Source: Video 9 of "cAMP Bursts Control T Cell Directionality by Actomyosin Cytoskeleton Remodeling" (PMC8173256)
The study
The authors film CEM cells, a human T lymphoblastic cell line, on glass coated with the adhesion molecule VCAM-1 and the chemokine CXCL12, and study how cAMP signalling and the actin cytoskeleton relate to cell shape and direction.

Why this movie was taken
It is the control for an experiment in which a 405 nm laser releases caged 8-Br-cAMP at the leading edge of a migrating cell. Here cells were incubated with DMSO (1/500) instead of the caged compound. The display colour, green, shows SiRActin, a far-red F-actin dye added for the last hour before rinsing and plating, used by the authors to mark stable actin. At 20 s a spot 7 µm in diameter is illuminated with a 1 ms pulse; the legend says a white circle marks it. Single panel, one image every 5 s, clock in min:s from 00:00 to 03:35. Scale bar 10 µm.

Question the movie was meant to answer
What, if anything, happens to the distribution of SiRActin and to cell shape after laser illumination alone, without caged cAMP?

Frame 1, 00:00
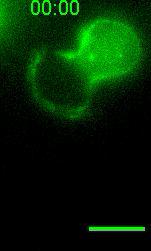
The subject is a CEM T lymphoblast crawling on VCAM-1, which its integrin α4β1 binds for grip, while CXCL12 signals through CXCR4 to promote polarity and motility. In migrating T cells generally, Arp2/3-driven polymerisation pushes out a thin front, while myosin II contracts the cell body and rear. SiRActin derives from jasplakinolide and favours long-lived filaments; because it was loaded before plating and then rinsed, newly assembled front actin may be under-reported.

The cell already looks polarised. Its rounded body, about 11 µm across, holds most of the SiRActin, with extra signal along its flanks and where it narrows toward a broad, dim lobe of similar width, probably the leading end. The lobe's interior is nearly devoid of label, but a weak curved rim outlines its edge. The interior could be a thin lamella with sparse stable actin, or a thick lobe filled by the nucleus, which is unlabelled here: in the authors' Movie 3, a T cell of the same hourglass shape carries its Hoechst-stained nucleus in the leading, SiRActin-poor lobe. A large bleb or an unlabelled neighbour is not excluded by one frame. Direction of travel is therefore inferred. Another labelled cell lies at the edge of the field.

The 405 nm pulse comes at 20 s. With only DMSO present, any later change must reflect light, vehicle or ordinary migration, not released 8-Br-cAMP. This frame is the baseline.

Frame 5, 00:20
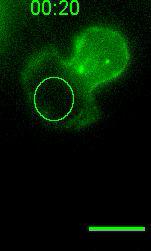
The cell is crawling, and the earlier inference holds: the dim lobe is its front. In 20 s the trailing edge moves about 2.5 µm toward it while the lobe's outer margin advances 1-2 µm the same way, so body and front travel together at several µm per minute. Front extension with rear retraction probably reflects actin assembly ahead and myosin II contraction behind, though neither is measured here. The coordinated motion also argues against an unlabelled neighbour.

Stable actin is already redistributing. The SiRActin-rich band on one shoulder weakens, a compact focus builds at the neck from about 15 s, and a separate small punctum persists within the body. The front rim gives way to broader, fainter zones spreading outside the lobe, which could be a thin sheet pushed out around it. Part of the overall dimming is not biological, because the neighbouring cell dims in parallel; the crisper rear cortex also suggests a focal shift.

The pulse is now marked over the front lobe. Because most of these changes began before it, they belong to ordinary migration; any light response must be judged from here.

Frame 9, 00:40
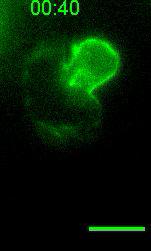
The cell keeps crawling after the pulse, and its stable actin concentrates into a rear cortical shell. The trailing edge advances a little over 2 µm, close to its pre-pulse pace, and the body narrows. From about 30 s SiRActin strengthens along the rear and flank, becoming a nearly continuous rim by 40 s. Myosin II is probably tightening this cortex and pushing the contents through the neck, though a focal shift could sharpen the rim. The shoulder band is reinforced, so its earlier weakening was transient, and bleaching is not dominating the body signal.

Two internal foci behave differently. The body punctum brightens, moves toward the neck and breaks up into a patchy network by 35 s; the neck focus blurs at 35 s, then stands out again at 40 s slightly farther forward. Stable filaments may be carried forward or remodelled, although focus could hide either spot.

The front margin extends about 2 µm ahead while one side barely moves, so protrusion is becoming lopsided. Faint label lies outside the lobe's sharper rim, first on one side and then, from 35 s, as a broad patch at the tip just ahead of the illuminated spot. The front therefore does not collapse, but it does gain some SiRActin within 20 s, no brighter than the rim was at the start. Advance of the front into that area may explain it; a light effect cannot be excluded. The rear enrichment also follows the pulse, but a crisper rear cortex preceded it.

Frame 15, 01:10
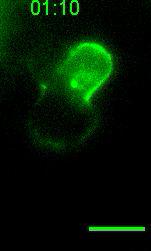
The cell is steering by keeping one part of its front and withdrawing another. One flank of the front lobe fades, then its margin pulls inward by about 3 µm, mostly from 01:00 to 01:10, leaving a notch marked by a small SiRActin focus that was already on the rim by 00:55. The remaining front persists and its tip creeps forward about 1 µm. Local adhesion loss plus cortical contraction could cause the notch, though neither is measured. The diffuse SiRActin patch at the front tip lasts to about 00:50 and then disperses, so the front's gain after the pulse was brief.

Rear retraction slows sharply: the trailing edge moves only about 1 µm in these 30 s, and most of that comes early. As it slows, the rear shell thickens into a cap by 00:50-00:55 and then thins. The band on the flank opposite the notch strengthens and lengthens toward the neck, while the shoulder facing the withdrawing side becomes diffuse. This asymmetry probably reflects uneven contraction that helps turn the cell.

The neck focus stays compact and almost stationary, so it is a different structure from the body punctum that broke up earlier.

The front survives illumination; its partial withdrawal 40-50 s later fits ordinary steering, but one cell cannot exclude a delayed light effect.

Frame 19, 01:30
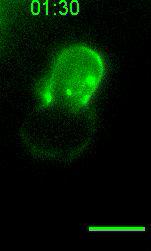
The cell is drawing its body in behind a front that is advancing again. Rear retraction recovers, about 1.5 µm in 20 s after its slow phase, while the leading margin moves forward about 1.5-2 µm and the lobe ahead of the notch widens, so the illuminated front still protrudes 70 s after the pulse. The body shifts about 1.5 µm toward the notch side, lining up with the front lobe.

Stable actin now marks both sides of the neck. The notch focus brightens and moves about 2 µm forward and inward, while the opposite flank tip stays almost fixed, so the gap between them narrows by about 1 µm, from roughly 7.5 to 6.5 µm. The flank behind the notch becomes better defined. This could be a contractile collar seen in section, but myosin II and adhesion are unmeasured. The notch therefore looks more like neck formation than the simple steering withdrawal I proposed.

The rear cap thins as a new SiRActin patch condenses beside the opposite flank from about 01:25. The compact punctum at the neck travels forward but shrinks, so stable filaments are probably being redistributed or remodelled; partial loss of focus could contribute.

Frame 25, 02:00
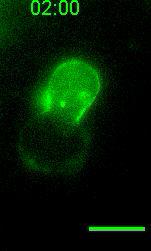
The cell is crawling steadily, its front and rear matched. Both the trailing edge and the front margin advance roughly 2.5 µm in 30 s, about 5 µm/min, so protrusion and retraction remain coupled 100 s after the pulse and cell length barely changes.

The two sides of the neck now behave differently. The notch-side SiRActin focus stays nearly fixed relative to the glass, spreading into a diffuse patch as the body slides past, while the opposite flank band lengthens into a straight, sharp edge whose tip travels about 3.5 µm forward. This probably reflects a temporary anchor on one side and cortical tension along the other; it weakens my idea of one symmetric collar, though adhesion and myosin II are not measured.

The punctum moves forward about 2 µm with the body and persists, so it is probably carried as a long-lived structure, and its earlier shrinkage may have been focus. Meanwhile the thick rear-flank rim thins and the patch beside it weakens, suggesting local remodelling. The front rim stays faint and uneven, with no collapse or marked label gain.

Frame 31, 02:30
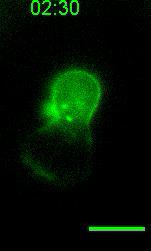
The cell keeps crawling more slowly, feeding its body through the neck while its stable actin regroups toward that neck. The rear advances about 1.5 µm and the front margin about 1 µm. The notch-side SiRActin patch now moves forward and inward about 1.5-2 µm with the body, so if it was an anchor, as I suggested, it has released. From this patch a tapered spur reaches the base of the front lobe, perhaps cortex under tension.

The neck half of the body, at first nearly as bright as the rear half, becomes almost 40% brighter by 02:20 and stays so; a flash of overall brightness at 02:10, partly shared with the neighbouring cell, is not counted in this. The opposite flank loses its intense straight band and thins as its tip swings outward, suggesting that tension there relaxes. The punctum travels another 2.5 µm into the neck, a weaker one appears behind it from 02:20, and faint label spreads into the lobe's base.

A small focus marks the notch-side corner of the front at 02:05-02:10. From about 02:15-02:20 that margin flattens and its rim consolidates into a band, while the rim on the other side fades. Stable filaments may be restraining protrusion there. This one-sided change begins nearly two minutes after illumination, so ordinary steering is likelier than a direct light response, though one cell cannot settle it.

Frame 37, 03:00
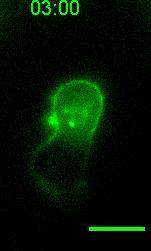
The cell lengthens and slims as its front outruns its rear. The trailing edge advances about 1.5 µm while the faint leading margin moves about 2.5-3 µm, so the cell gains at least 1 µm in length and the close match of protrusion and retraction has loosened. The front lobe narrows from roughly 12 to 10 µm, mostly as its notch-side margin draws inward, so part of the extension may be the same contents squeezed into a narrower shape rather than new growth.

The notch-side SiRActin patch compacts into a tight focus carried forward with the body, further evidence against a lasting anchor. Its spur is a short stub at 02:40-02:45, then lengthens by 02:55-03:00 into a thin line continuing along the lobe's side. This is probably cortex pulled straight as that side withdraws, though tension is not measured. The opposite flank's sharp edge strengthens until about 02:55, then softens, so its earlier relaxation was brief.

The front rim band becomes diffuse by 02:40 and ends as a weak curved rim while the margin advances, so it did not restrain protrusion for long, as I suggested. The punctum persists but moves only about 1 µm, lagging the body, so it is not simply passive cargo.

The illuminated front still protrudes without lasting label gain.

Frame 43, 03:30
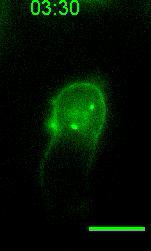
The cell stretches further as rear retraction nearly stalls while the front still creeps ahead. The trailing edge advances only about 0.5 µm, against about 1.5 µm in the previous interval, whereas the very faint leading margin moves roughly 1.5 µm, though its signal is now close to background. Rear adhesion or weaker contraction could hold the body back, though neither is measured. From about 03:25 a faint haze of label shows just behind the rear cortex on the flank opposite the notch side, perhaps membrane still held behind or a part of the rear out of focus.

The front lobe narrows from about 10 to 8 µm as its notch-side margin draws steadily inward. The SiRActin band at its front corner fades as the line along that side straightens, probably cortex pulled taut as the front elongates.

A new, bright punctum appears by 03:15 beside the opposite flank and persists, almost stationary. Its abrupt arrival suggests movement into focus, although rapid actin assembly is possible. The older punctum stays near the neck, and the notch-side focus moves forward about 1 µm.

More than three minutes after illumination, this control cell remains polarised, without collapse or lasting SiRActin gain at the front; the late slowing has no clear link to the pulse.

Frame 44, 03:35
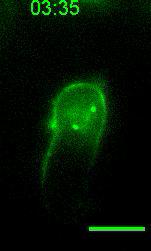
The cell stays paused at its rear in this last 5 s, since the trailing edge does not measurably move, while cortical stable actin strengthens on both sides. On the notch side the line running from the SiRActin focus along the front lobe becomes about 1.7 times brighter and more continuous, and the focus loses its outward bulge and lies flatter against the body without brightening itself. The rear-flank cortex on the opposite side also brightens, by roughly 30%, while the body as a whole hardly changes. This fits cortex drawn taut or reinforced along the stretched cell, although a small focal change could sharpen both edges together, and one frame cannot show that it lasts. Both bright puncta persist within about 0.5 µm of their previous positions, so the newer one is not a momentary flicker. The front rim is now too faint to judge its advance.

Over the whole movie, this illuminated control cell stayed polarised and crawled on, with its SiRActin repeatedly rearranged but never lastingly gathered at the front. Light plus DMSO therefore caused no obvious collapse or reversal here, but one cell cannot exclude subtler effects.

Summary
This CEM T cell crawls by extending a front lobe poor in stable actin while drawing a SiRActin-rich body behind it. Integrin grip on VCAM-1 and CXCL12 signalling are expected to support this, with actin assembly in front and myosin II contraction behind, though none of these was measured. The cell is polarised at 00:00 and already moving before the 20 s pulse. By 00:40 stable actin forms a rear cortical shell, and rear retraction then slows sharply from about 00:45 to 01:10. The front lobe partly withdraws on one side (01:00-01:10), the neck sharpens, retraction resumes, and by 02:00 the body-to-front axis has turned roughly 35-40° from its start. Label strengthens alternately on the two flanks of the neck, while a punctum is seen through most of the movie. The body covers about 11 µm in 215 s, roughly 3 µm/min on average. From 02:30 the front outruns the rear and slims; after 03:00 rear retraction nearly stalls, and by 03:35 a line of SiRActin runs from the notch-side flank along the front.

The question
The movie answers partly. After illumination without caged cAMP, SiRActin did not gather lastingly at the illuminated front, and the cell neither collapsed, rounded nor reversed (00:40, 02:00, 03:00). In the companion Movie 8, one cell with caged 8-Br-cAMP, the front lobe shrinks from about 01:00 into a bright bead by 01:30 on a rounded body, and re-extends only from about 03:00. Here SiRActin and shape did change: a diffuse patch appeared briefly at the front tip (00:35-00:50), a rear shell formed, the rear slowed, flank foci shifted, the cell turned and its front narrowed. The one-sided withdrawal at 01:00-01:10 comes after a delay similar to the collapse in Movie 8, but it is partial and the front then advances. Redistribution and movement had begun before 20 s, so ordinary migration is the likeliest cause. The front rim, clear at 00:00 and nearly lost by 03:35, was fading before the pulse; bleaching or focus may contribute, since the neighbouring cell dimmed too. One cell, with a short baseline and no unilluminated comparison, cannot exclude subtle light or DMSO effects.

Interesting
First, a compact SiRActin punctum near the neck can be followed from 00:40 to the end, and probably from 00:15 with a lapse at 00:35; a different body punctum breaks up by 00:35, and a new one appears by 03:15. They could be actin near the centrosome, where Arp2/3 nucleates filaments in resting lymphocytes (PMC4802043), actin on endosomes, or dye trapped in vesicles. I am confident of the persistence, but unsure of the identity. Z-stacks with centrosome and lysosome markers plus phalloidin staining would distinguish these.

Second, stable actin strengthens on one neck flank and then the other as the cell turns and slims, ending as a line along the notch side at 03:35. Uneven cortical tension may help steer; moderate confidence in the association, low in the cause. Myosin II imaging and laser cutting of one flank would test it.

Third, the front lobe keeps advancing with little SiRActin inside. It may be a thin lamella of young filaments that the preloaded dye misses, or it may hold the nucleus: in Movie 3 the Hoechst-stained nucleus fills the SiRActin-poor leading lobe of a similar hourglass-shaped cell. The fainter zones outside the lobe's rim at 00:20-00:40 would then be the true thin sheet. Moderate confidence that the nucleus contributes; bleaching and focus also dim the rim. Hoechst, LifeAct and a membrane marker imaged alongside SiRActin would separate these.

